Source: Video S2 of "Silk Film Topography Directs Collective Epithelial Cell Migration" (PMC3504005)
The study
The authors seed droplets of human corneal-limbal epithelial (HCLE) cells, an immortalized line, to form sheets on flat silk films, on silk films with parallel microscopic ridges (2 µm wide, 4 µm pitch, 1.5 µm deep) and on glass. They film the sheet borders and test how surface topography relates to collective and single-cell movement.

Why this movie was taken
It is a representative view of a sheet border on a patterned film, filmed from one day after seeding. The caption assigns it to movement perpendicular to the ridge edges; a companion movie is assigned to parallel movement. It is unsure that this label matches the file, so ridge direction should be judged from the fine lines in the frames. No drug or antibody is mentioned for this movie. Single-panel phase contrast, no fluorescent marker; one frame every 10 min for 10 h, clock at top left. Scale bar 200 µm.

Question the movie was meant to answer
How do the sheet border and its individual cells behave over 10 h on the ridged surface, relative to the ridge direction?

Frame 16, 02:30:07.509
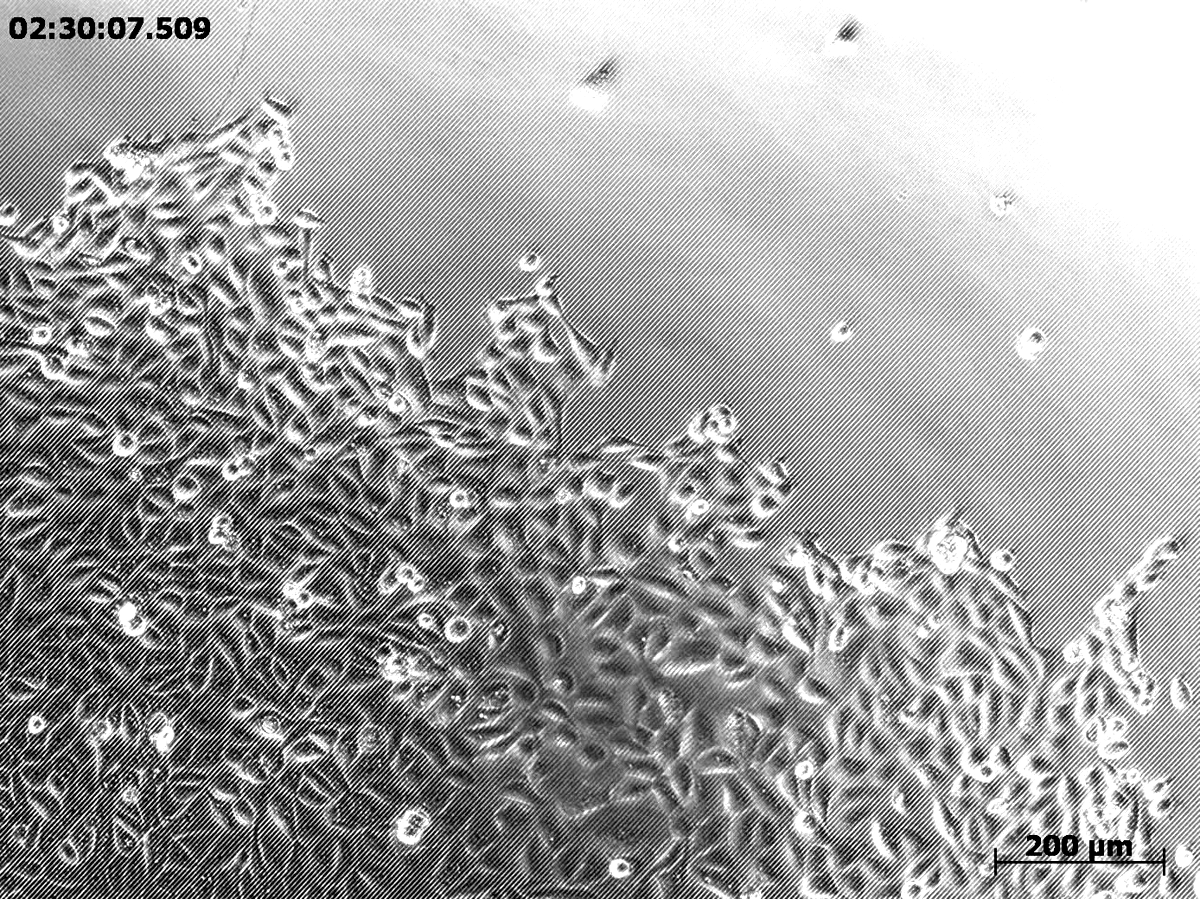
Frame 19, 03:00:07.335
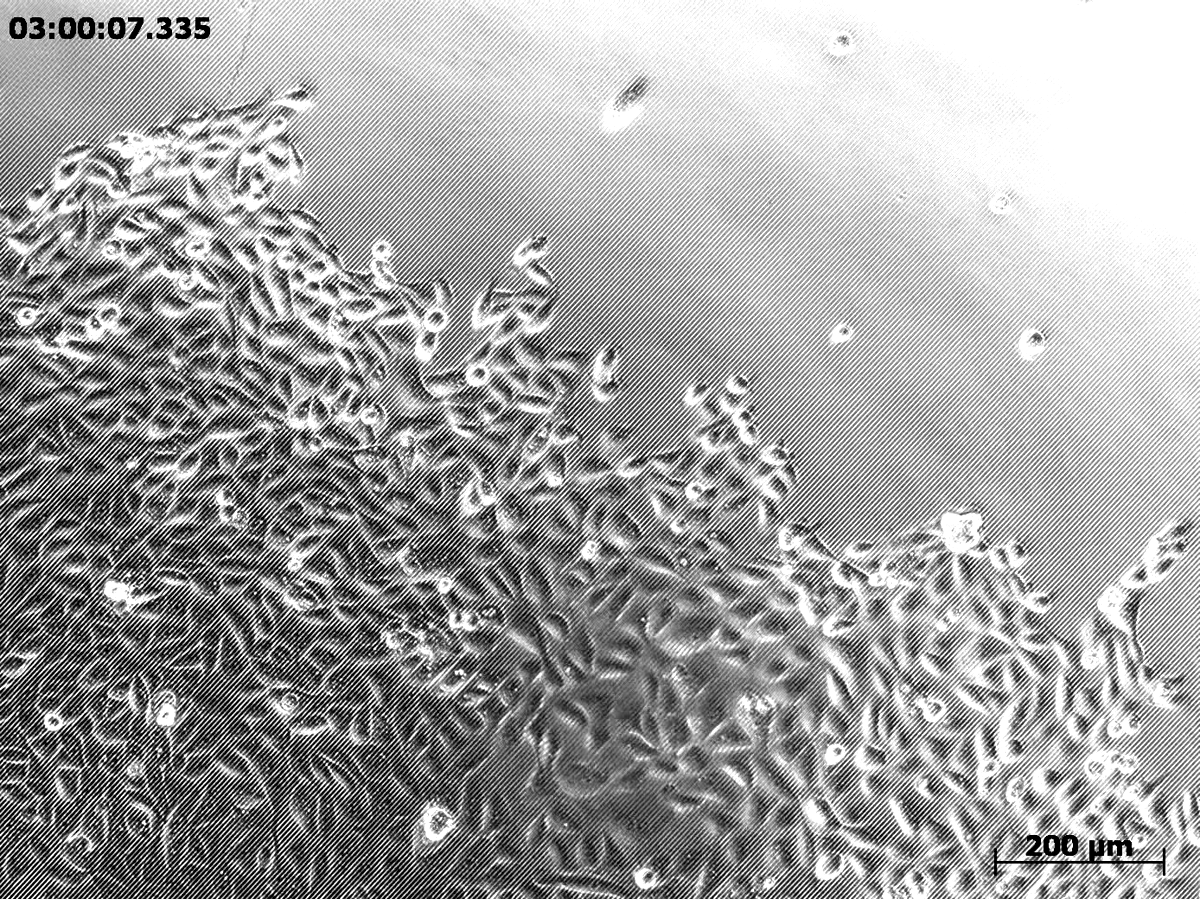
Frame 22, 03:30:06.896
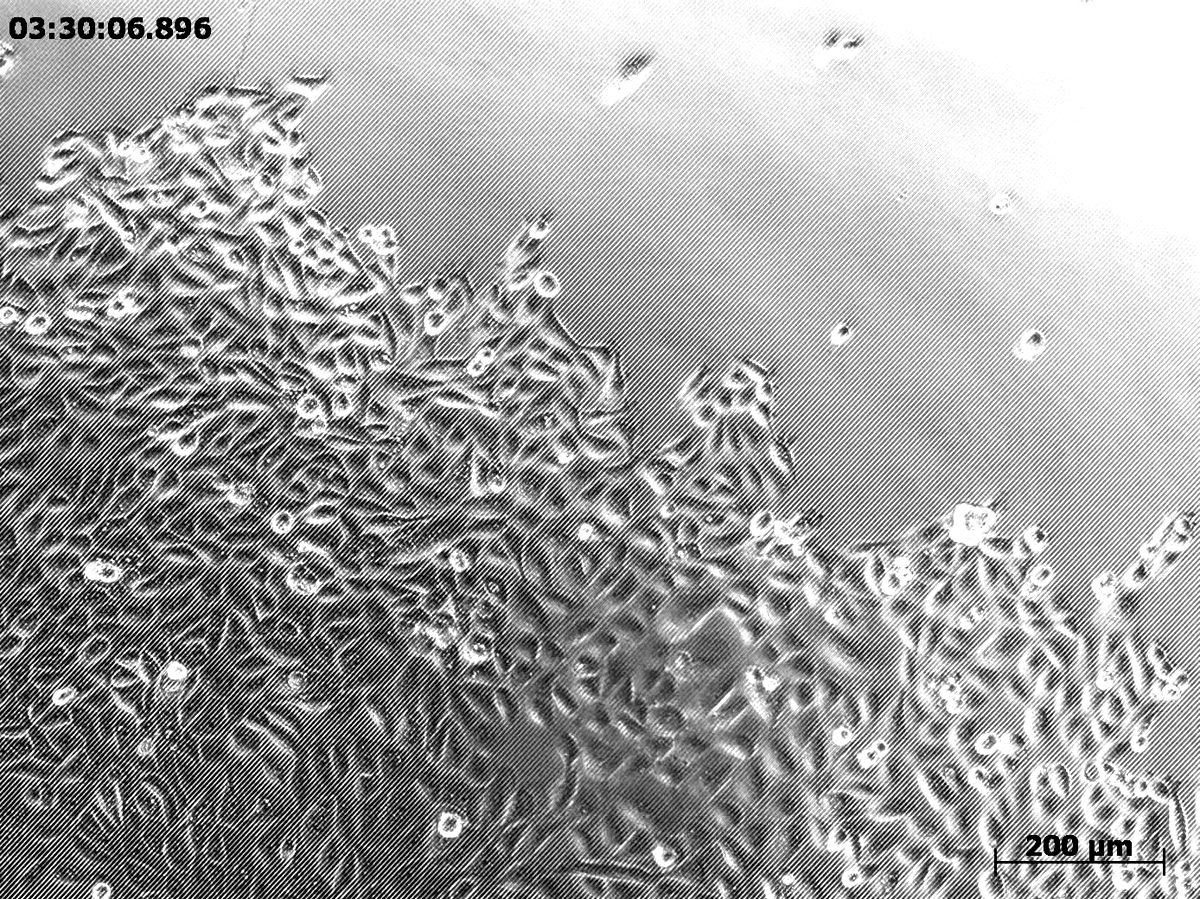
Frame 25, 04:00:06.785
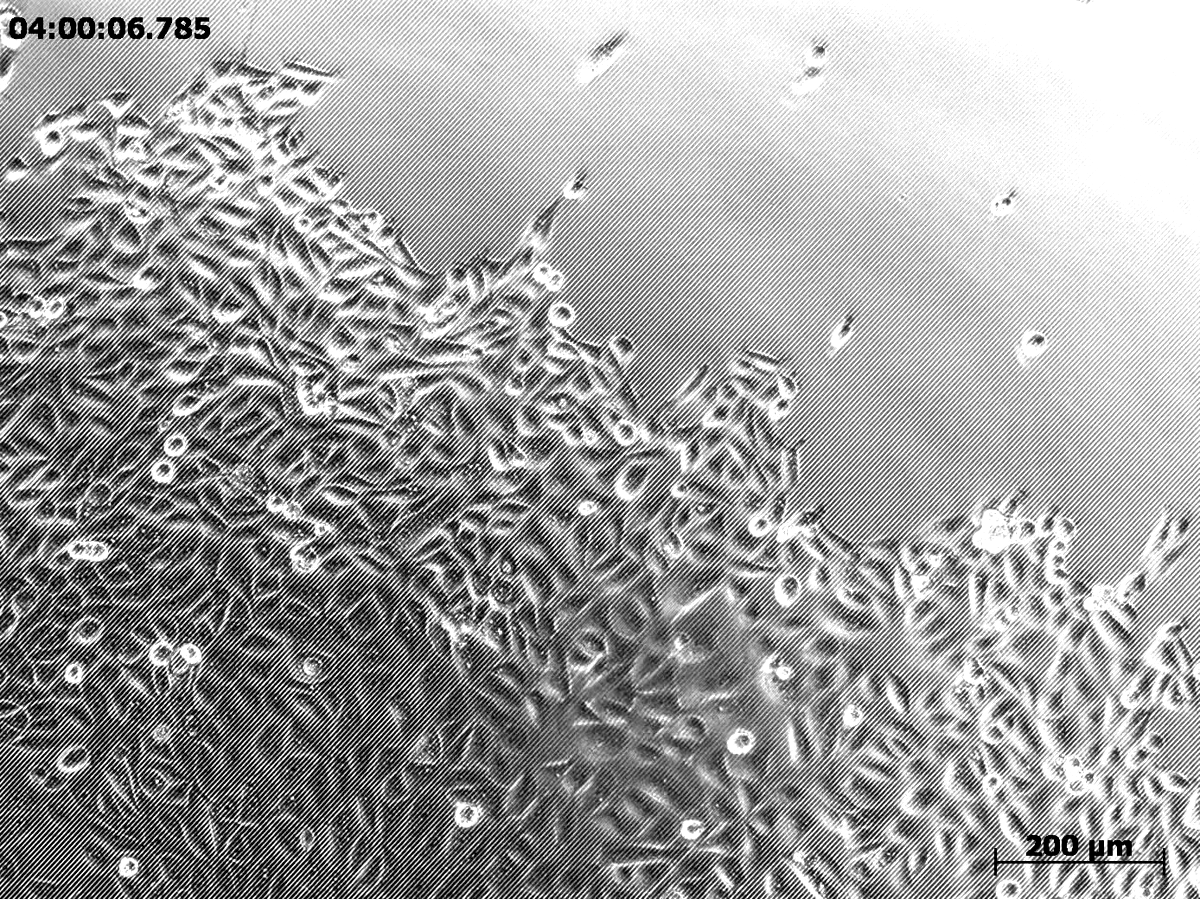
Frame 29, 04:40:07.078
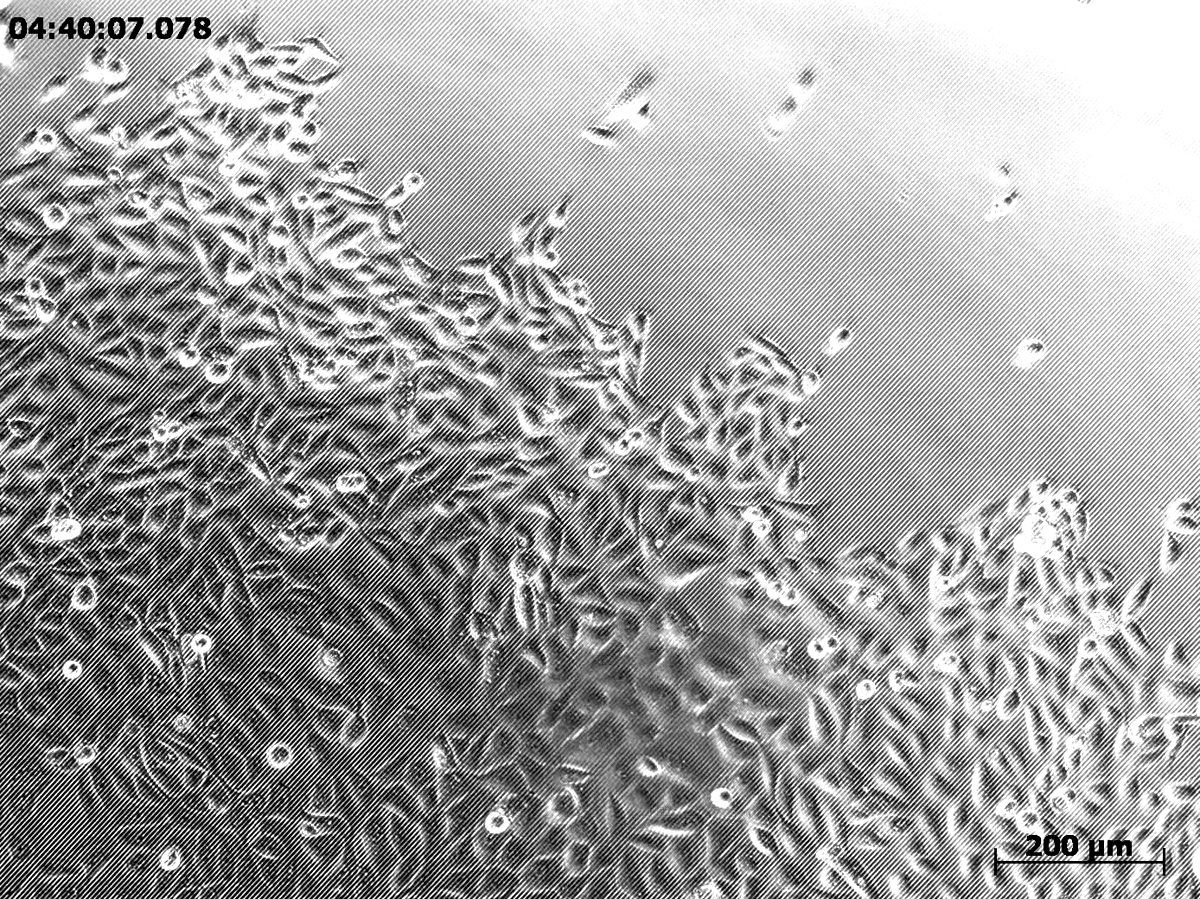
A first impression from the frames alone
Interior splits into two diverging, shearing streams. Seen in frames: persistent bright bodies act as tissue landmarks. From about 06:00 to 10:00 a small round body higher in this region drifts left by roughly 150-200 µm. A ring-shaped cell and a larger round cell below it drift right and up. A dark-centred body between them drifts left by less, so velocity changes with position across the layer. Earlier, from 02:30 to about 05:20, a bright oblong body above also goes left and up while a round body below goes right and up. Distances are eye estimates from the contact sheets. Inference: the sheet behind the edge is not one outward-moving layer but contains a lasting shear or part of a swirl. This fits the separate streams of note 18. Established: confluent epithelia can show swirls, but whether ridges seed or orient them is not addressed in the background. The streams could be set by two free edges, by the stalled recess or by ridge friction.

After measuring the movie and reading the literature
Cells behind sheet edge move in opposing bands
In one movie of a corneal cell sheet on ridged silk, a band of cells about 200 µm wide, hundreds of micrometres behind the edge, turns and moves sideways against its neighbours for about five hours, travelling mainly across the ridges.

What cannot be tested comes first: there is one movie per condition and no perturbation, so the cause of this flow, and any role of the ridges, is open.

What is seen is strong. For the first two hours the whole visible sheet moves up and right at about 58 µm/h with polar order 0.92. Between roughly 03:30 and 05:00 a zone on the left, a few hundred micrometres behind the border, turns left. By 08:20 the region left of the recess holds three bands: right at the top, left in the middle at about 45 µm/h, right at the bottom. Of 49 landmarks tracked consistently forward and backward from frame 37 to 61, 13 of 15 in the middle band go left, against 12 of 14 above and 19 of 20 below that go right. Drift in that interval is about 2 px, and the velocimetry recovered a synthetic shear. The observation is confirmed, with a third band added.

Two limits apply. The leftward cells mostly rise too: 8 of 13 end further from the front and 5 do not, so the band is lateral more than backward. And the lower stream has faded by 10 h near the centre of the field. Cells of the lower stream turn up and back into the middle band, so this is a swirl and a shear, not two independent streams.

Ridges lie at 47 degrees. The leftward patch moves 27-30 µm/h across them and 4-8 along them, so contact guidance along ridges does not explain it. Because the front advances roughly along the ridges here, across-ridge and sideways motion coincide.

Polar order falls in both ridged movies (to 0.53 and 0.46) and less on flat silk (0.78). At 300-450 µm depth, opposing flow reaches 0.38, 0.29 and 0.02. Against a ridge effect, flat silk shows up to 0.16 near its edge, and the ridged sheets move more slowly. Leftward flow appears first at the left of the field, so an unseen pull there is also possible.

The source paper's migration figures show borders, orientations and sparse tracks, without this flow; its captions for S2 and S3 are probably swapped. Swirls in spreading epithelia are known. Opposed streams on grooves are known in endothelium, running along the grooves. This is a real, unreported new case of a known kind, most likely ordinary epithelial swirling.

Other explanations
1. Ridges favour recirculation without orienting it, about 20%. Needed test: replicate ridged and flat sheets with matched borders; cannot be run. For: both ridged movies lose polar order (0.92 to 0.53; 0.86 to 0.46) and end with 0.18 and 0.24 opposing flow, flat 0.06. Against: 2 ridged versus 1 flat movie; ridged sheets also slow (58 to 36 and 42 to 35 µm/h against 63 to 59), borders differ, and flat S1 shows up to 0.16 counterflow within 150 µm of its border.
2. Pull from an edge outside the frame, or flow set by the lobes and recess, about 12%. Needed test: a wider field; cannot be run. For: left-to-right onset. Against: no such edge is visible, and upward drift of a tilted band could mimic the spread.
3. Ridge-aligned antiparallel streams as in endothelium, about 2%: the leftward band moves mainly across the ridges and the ridge-axis order falls 0.60 to -0.04.
4. Artefact, about 1%: drift about 2 px, tracks return within 8 px, PIV and landmarks agree. PIV with bright bodies masked out was not run.

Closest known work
Nearest opened: PMC9120158 (passages): HUVEC monolayers on 5 µm grooves form antiparallel streams 100-150 µm wide, absent on flat. Same: opposed bands far wider than a groove. Different: endothelium, no free edge, streams run ALONG the grooves and stay in place. It cites transient antiparallel streaming of epithelial cells on aligned collagen (Haga 2005, not opened), so opposed epithelial streams on oriented substrates are not new in kind.
PMC7757824 (opened, passages): spreading-epithelium model with growing swirls behind the edge, stated to agree with experiments; no ridges.
PMC7283219 (opened, passages): PIV of limbal epithelial sheets shows fluid-like collective flow; no opposed streams in passages read.
PMC7075903 and PMC5618285: abstracts only (swirl-like correlations in epithelia; lens sheets slowed by grooves).
Left as new: one example of opposed bands behind the free edge of a corneal epithelial sheet on ridges, with the return band moving mainly across the ridges.

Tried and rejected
Stage drift as cause. Phase correlation of an empty area failed in the main movie, so a fixed speck was used. Landmark identity swaps. Streams along the ridges. Uniform outward flow: true for the first hours, rejected after about 5 h. Depth of view as the reason for the flat difference: the difference holds at 300-450 µm, with some empty bins in S3. S1 was not drift-corrected; its drift is about 3 px in total. A strictly backward stream: narrowed to a lateral one, since only 8 of 13 leftward landmarks end further from the front.

